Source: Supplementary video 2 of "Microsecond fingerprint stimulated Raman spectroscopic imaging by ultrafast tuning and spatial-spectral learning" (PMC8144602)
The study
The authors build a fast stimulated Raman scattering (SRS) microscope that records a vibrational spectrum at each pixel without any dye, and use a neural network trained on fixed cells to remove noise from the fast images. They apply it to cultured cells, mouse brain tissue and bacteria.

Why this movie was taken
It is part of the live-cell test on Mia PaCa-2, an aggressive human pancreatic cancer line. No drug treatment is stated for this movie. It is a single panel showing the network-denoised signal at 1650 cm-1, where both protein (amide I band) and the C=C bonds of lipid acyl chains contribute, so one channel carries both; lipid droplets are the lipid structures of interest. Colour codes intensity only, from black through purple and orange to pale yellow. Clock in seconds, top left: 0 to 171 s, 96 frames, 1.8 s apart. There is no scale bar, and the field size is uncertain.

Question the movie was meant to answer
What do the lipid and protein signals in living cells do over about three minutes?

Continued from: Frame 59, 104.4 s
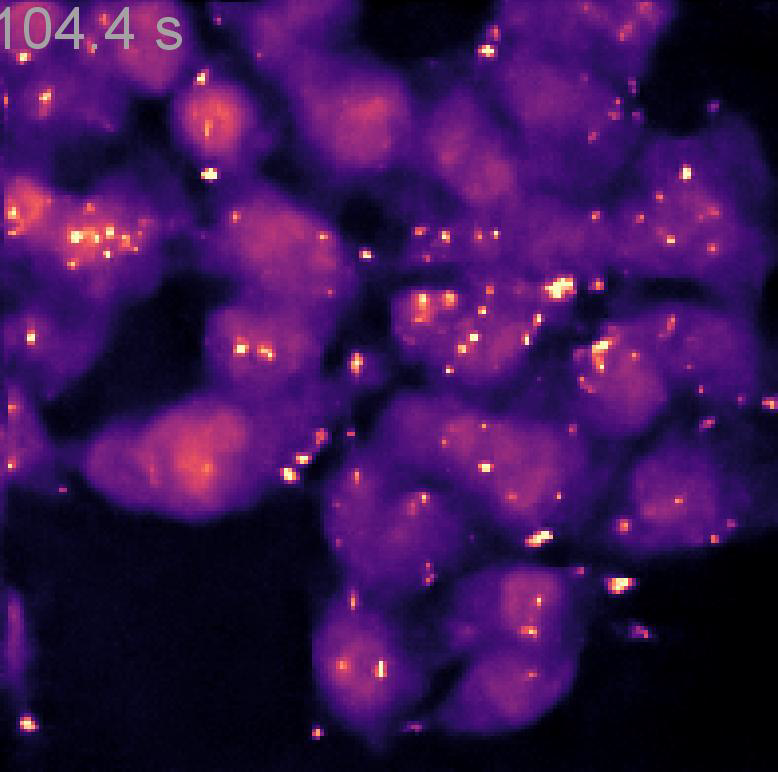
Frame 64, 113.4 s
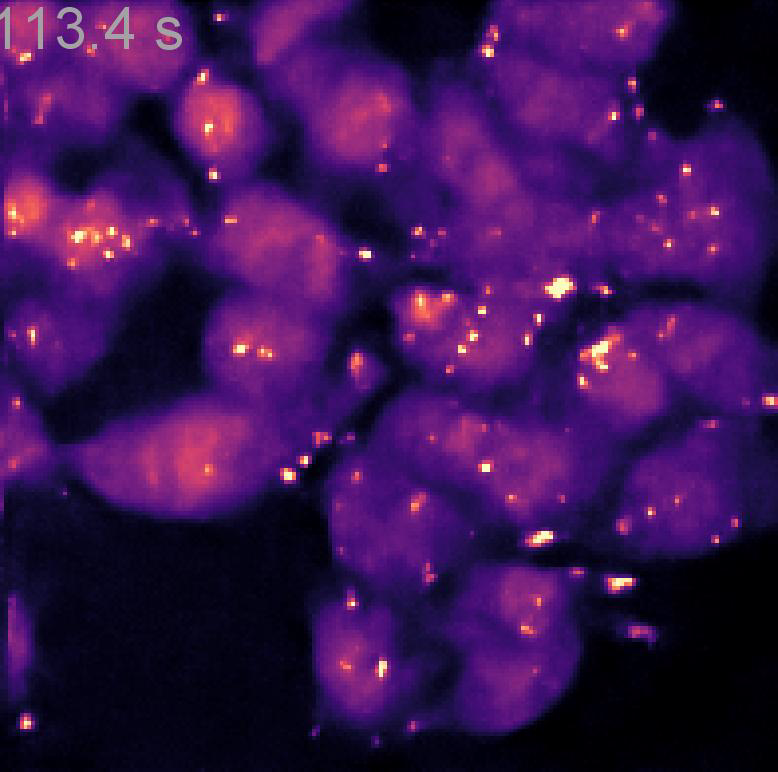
The cells keep drawing on the same lipid sites while their protein-rich zones lose definition, which probably means a slightly different cell height is being sampled again. Zones that had sharpened soften in the large lower-left cell, the two-lobed lowest right cell and the cell at the right edge of the patch. The lower-left cell's tapered end also reaches out again toward its left neighbour, so the retraction I suggested was brief or only a focus effect.

Droplets respond differently from place to place. In that right-edge cell, a spot beside the interior droplet brightens again from about 108 s; the same site was lit at about 81 s, so a held droplet is probably crossing focus rather than forming anew. The droplet on that cell's upper margin stays put. In the polygonal cell at the left, the far-margin spot that had lasted since 72 s fades by 113.4 s. The lipid-rich right-hand cell's store packs into a denser mass with a brighter spot beneath it, though fusion cannot be resolved. Spots return along the line from the cluster-bearing left cell, again supporting a lasting process or margin. The short diagonal row in the central droplet-rich cell barely moves, so those droplets are probably tethered.

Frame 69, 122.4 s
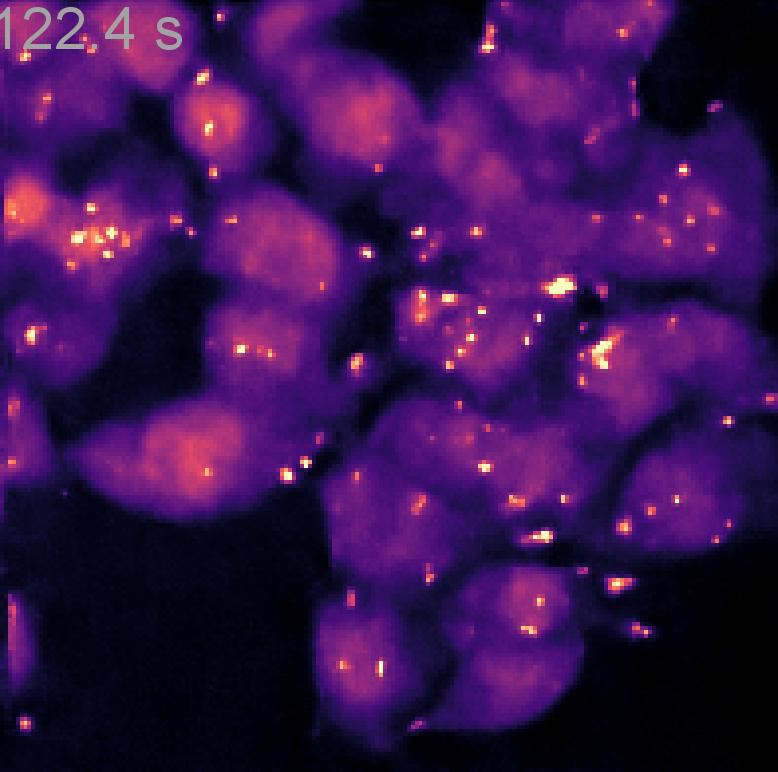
The marginal droplet of the right-edge cell runs again, in the same direction as its first run. Along the upper margin, a short streak condenses into a bright compact spot as it glides about a seventh of the cell's width over the 9 s, ending close to where it sat at the start of the movie. The same cell's interior droplets, including the one that brightened at 108 s, hold position. Alternating rests and runs both ways along one path fit a droplet engaging and releasing microtubule motors; a margin or thin process moving to and fro would look alike, so the cause remains a guess.

The large cell below the central droplet-rich one builds up two spots at its lower margin by about 118 s while its interior droplet stays fixed, again suggesting that mobility differs within one cell. Along the line from the cluster-bearing left cell, a compact spot forms near mid-gap from about 117 s.

Protein-rich zones regain clear edges in the large lower-left and two-lobed cells, but the zone beside the lipid-rich right-hand cell's store softens. This opposite change suggests that cells shift in height or shape individually, as well as any shared focus change; protein gain or loss need not be involved.

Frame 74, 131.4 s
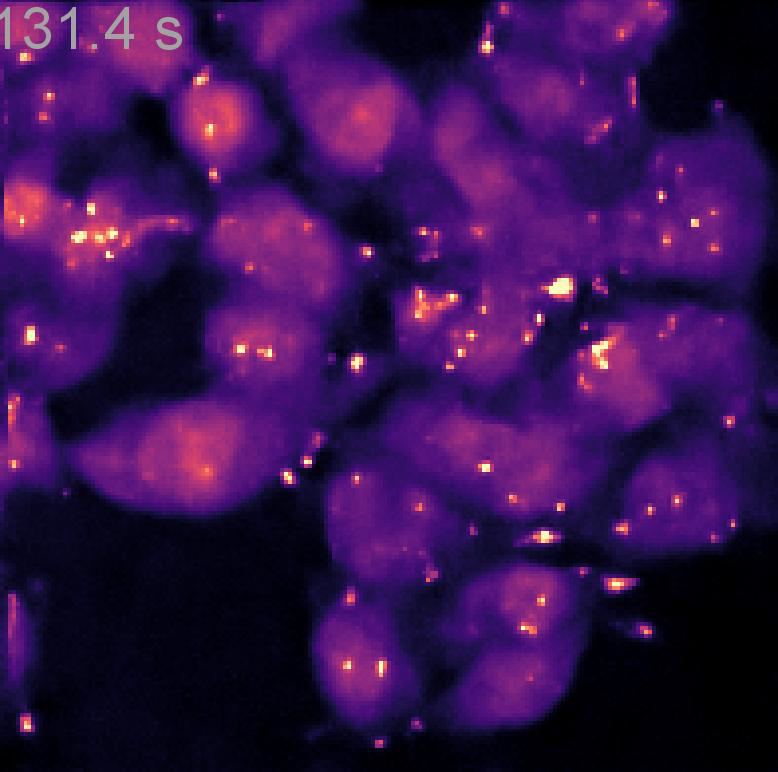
The cells keep shuffling droplets around fixed stores, and the marginal run has ended: the spot at the right-edge cell's upper margin stays put and dims slightly, so its travel comes in short bouts between rests. From about 126 s, the separate spots along the line from the cluster-bearing left cell join into a continuous strand that lasts to 131.4 s. Its brightest spot also begins to slip slowly back toward that cell, so lipid on this line can now be followed over a short distance. A thin process or margin holding lipid is the best reading.

In the large cell below the central droplet-rich one, the broader lower-margin deposit tightens into a compact spot while the interior droplet again stays fixed. The central cell's two upper deposits become linked by 131.4 s, while its diagonal row holds its general layout; regrouping fits better than lipid synthesis.

The lower-left cell keeps a brighter core beside its fixed droplet, and the top-centre cell's two brighter areas strengthen briefly at about 128 s. Neither shows a distinct new centre, so these could be nuclei, thicker cytoplasm or lipid-rich membrane; nucleoli cannot be identified here.

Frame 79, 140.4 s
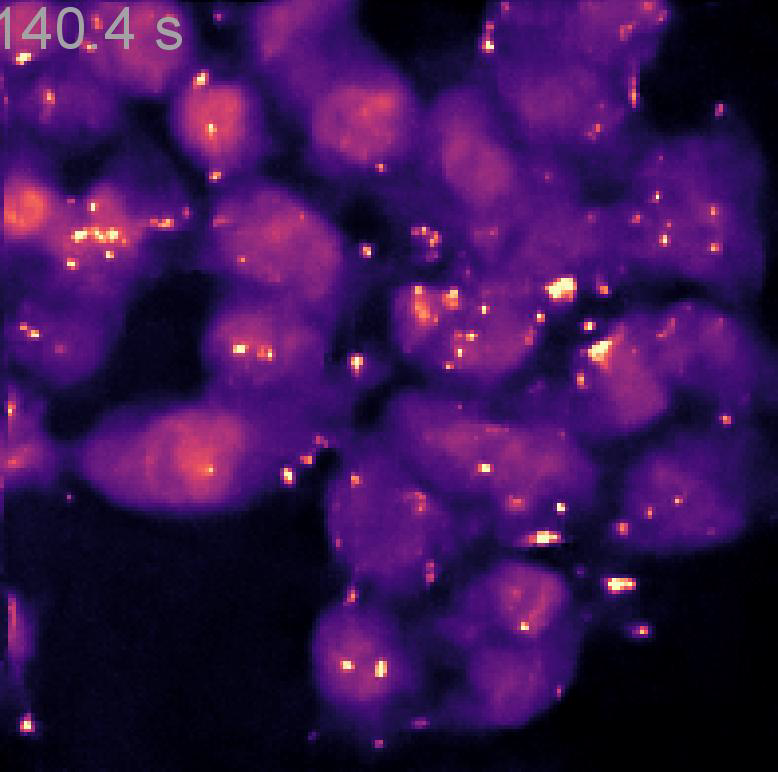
The cells keep loosening and repacking their lipid stores around a few apparently fixed droplets. In the lipid-rich right-hand cell, the curved strand below the main store detaches by about 136.8 s, leaving a compact wedge with one spot below it and another brightening above at 138.6 s. This again fits a retained core with looser droplets, although tilt through focus could separate them too.

The line from the cluster-bearing left cell draws in: its bright spot slides back toward that cell and joins a short strand there, leaving one spot beyond. The neighbour's marginal spot drifts the same way, out toward the gap. Spots on both sides moving together suggest that a shared thin process or margin is being pulled, or that lipid is carried along it.

In the large cell below the central droplet-rich one, the lower-margin spot I called compact spreads into a weak patch, while a neighbouring one brightens and the interior droplet stays fixed. Opposite changes this close argue against focus drift alone or general lipid loss.

The upper zone of the two-lobed cell gains a sharper edge with brighter patches inside. A nucleus with nucleoli could look like this, but the broadening and fading bodies probably also reflect changes in the height sampled.

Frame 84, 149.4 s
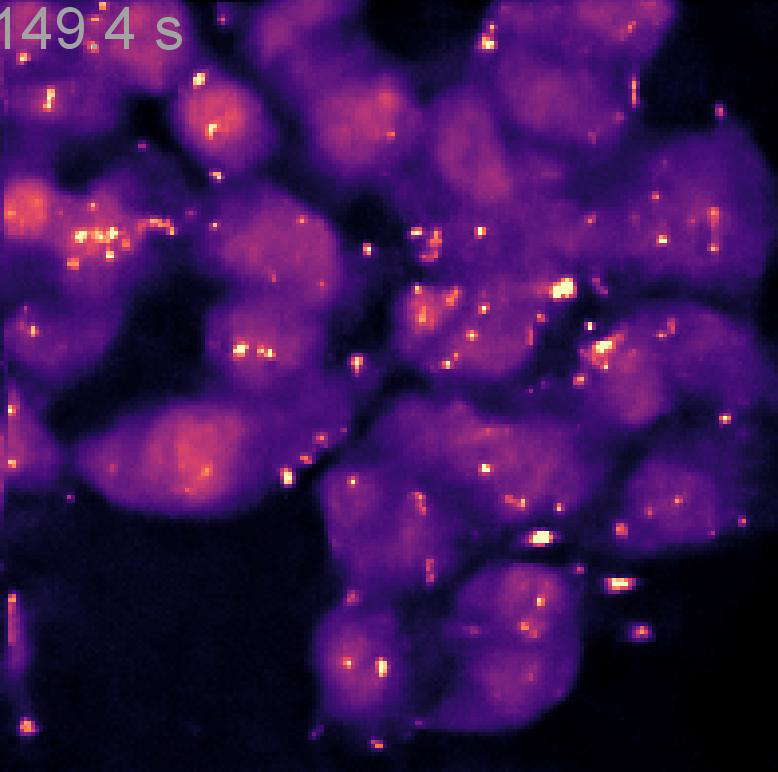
The cells keep regrouping lipid around fixed droplets while the protein-rich zones soften again, so local droplet movement and a change in the height sampled probably overlap. In the large cell below the central droplet-rich one, the weak lower-margin patch gathers into a short row by about 145.8 s, as its neighbour dims and the interior droplet stays put. The central cell's diagonal row straightens as its upper mass loosens, so those droplets can shift a little within their tether; my remark that they barely move was too strong.

On the line beside the cluster-bearing left cell, the near strand brightens, while the neighbour's marginal spot has moved out into the gap by 145.8 s, still drifting toward the left cell. That continues the shared movement along this line.

In the two-lobed cell, the droplet over the upper zone, dim since about 137 s, brightens again at the same place by 147.6 s as that zone's edge blurs. If the zone is a nucleus, the droplet more likely lies above or below it than inside; a return to focus explains both changes better than new lipid synthesis.

The lipid-rich right-hand cell's compact wedge broadens and regains signal beneath it, so the strand's separation was brief.

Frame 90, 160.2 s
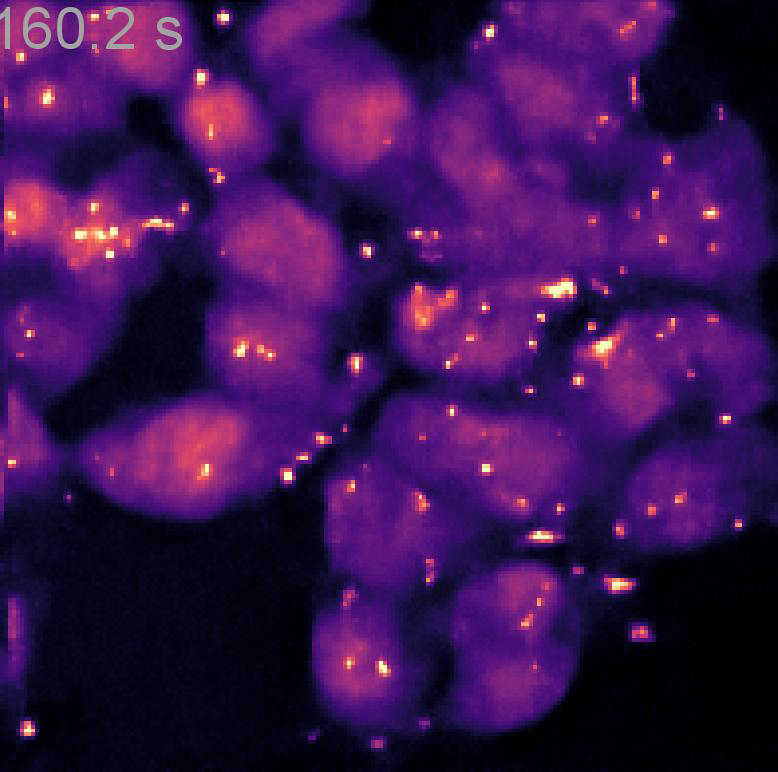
The cells show more discrete droplets in several places at once, which probably combines a small shared change in the height sampled with local rearrangement. In the large cell below the central droplet-rich one, a spot lights up at the upper margin by about 154.8 s and stays; lipid had shown close to this site at about 20-36 s. The lower-margin row meanwhile shrinks to one spot and the interior droplet again holds still. Two isolated spots also emerge in the lipid-rich right-hand cell, well away from its retained store, at about 156.6 and 158.4 s. Such abrupt arrivals fit droplets entering focus better than new lipid synthesis.

The L-shaped group above the central droplet-rich cell fades over the same period, so focus is not sharpening lipid everywhere. The central cell's loosened upper mass packs into a dense V-shaped deposit, though fusion cannot be resolved. The strand next to the cluster-bearing left cell becomes continuous and bright from about 151 s, so lipid is gathering at the near end of that line. In the two-lobed cell, spots over the upper zone form a diagonal row from about 154.8 s as that zone's edge sharpens again. This weakens my link between the earlier brightening and edge blurring: droplets there may also rearrange independently of focus.

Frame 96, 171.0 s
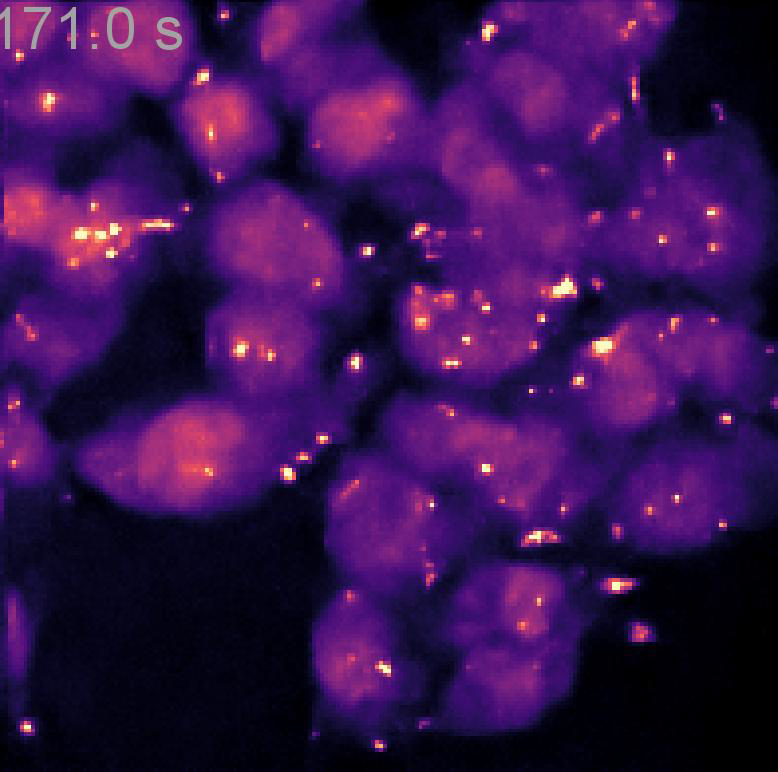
The cells end the movie still loosening and regrouping lipid around fixed droplets. In the central droplet-rich cell, the dense V-shaped deposit opens into separate spots from about 165.6 s, as the lower end of its diagonal row becomes a short pair, so the V was probably packed droplets rather than one fused mass. In the large cell below, the interior droplet holds still again while the lower-margin spot fades after 165.6 s. The upper-margin spot there stretches into a weaker streak but is still present.

The strand already lying next to the cluster-bearing left cell lengthens slightly by 167.4 s, supporting a lasting process or margin. The upper-right protrusion keeps its lipid tip, and the right-edge cell's marginal droplet has rested since about 124 s. In the two-lobed cell, the body outline becomes more angular as the upper zone sharpens, suggesting local shape or height change.

Over three minutes, the cells keep their diffuse protein-rich signal and lipid sites while individual droplets shuffle. Total compact lipid signal is the same at the end as at the start to within a few per cent, so net synthesis or breakdown is not evident. Directed movement is rare and comes in short bouts.

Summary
Mia PaCa-2 cells store lipid in droplets set within protein-rich cytoplasm. Over 171 s they keep this layout while individual droplets move locally. A few cells hold dense clusters and many hold only scattered spots, from start to end. Main stores act as retained cores with looser droplets around them: in the lipid-rich right-hand cell a chain beneath the store fills (43 s), nearly vanishes (86 s), refills (about 90 s) and breaks up again (104 s). Many spots that seem to appear return to a site lit before, which fits movement through the thin focal plane better than synthesis or lipolysis. Directed movement is rare. One droplet on the right-edge cell's upper margin runs one way (18–32 s), probably slides back (84–93 s), and runs forward again (112–122 s), resting in between. The upper-right cell pushes out a thin point between about 65 and 85 s, with lipid at its tip to the end. Protein-rich zones sharpen and soften repeatedly, probably through changes in cell height or focus.

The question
The movie answers it partly. Lipid signal is dynamic but local: droplets shift, cluster and disperse around lasting sites, with few short directed runs. The diffuse, largely protein signal keeps its distribution, with modest changes in zone edges and outlines. Total compact lipid signal varies by only about 3% with no trend, so no net gain or loss shows; the brightest spots saturate the display, so small changes in them would be hidden. This channel alone cannot separate protein from lipid, though the companion fatty-acid map confirms nearly all compact spots as lipid. The field does not drift sideways, but focus changes cannot be excluded: cells' diffuse signals fluctuate partly together. Many spots cannot be linked between frames 1.8 s apart, and denoising may alter faint ones.

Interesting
1. Droplets differ in mobility. In the large cell below the central one, an interior droplet stays fixed for the whole movie while marginal spots come and go, and the right-edge cell's marginal droplet shuttles while its interior ones hold. ER or mitochondrial contacts could tether some and microtubule motors move others. The difference is well supported, the cause a guess. In other cells, microtubule disruption makes directed droplet runs rarer (PMC13400741); tubulin labelling and the same disruption here would test it.

2. Lipid follows a lasting line beside the cluster-bearing left cell. Its spots fade by 43 s and return, and from about 117 to 149 s spots on both sides of the gap slide toward that cell, ending in a bright strand there. A shared process being pulled, or transport along it, would explain this. Membrane and tubulin labels with faster imaging would separate them.

3. The upper-right protrusion carries a lipid spot at its tip. That edge and tip move in opposite directions makes real shape change likely. Whether the lipid is a droplet carried outward or membrane gathered at the tip is unknown; a membrane dye with a droplet-coat marker would tell.

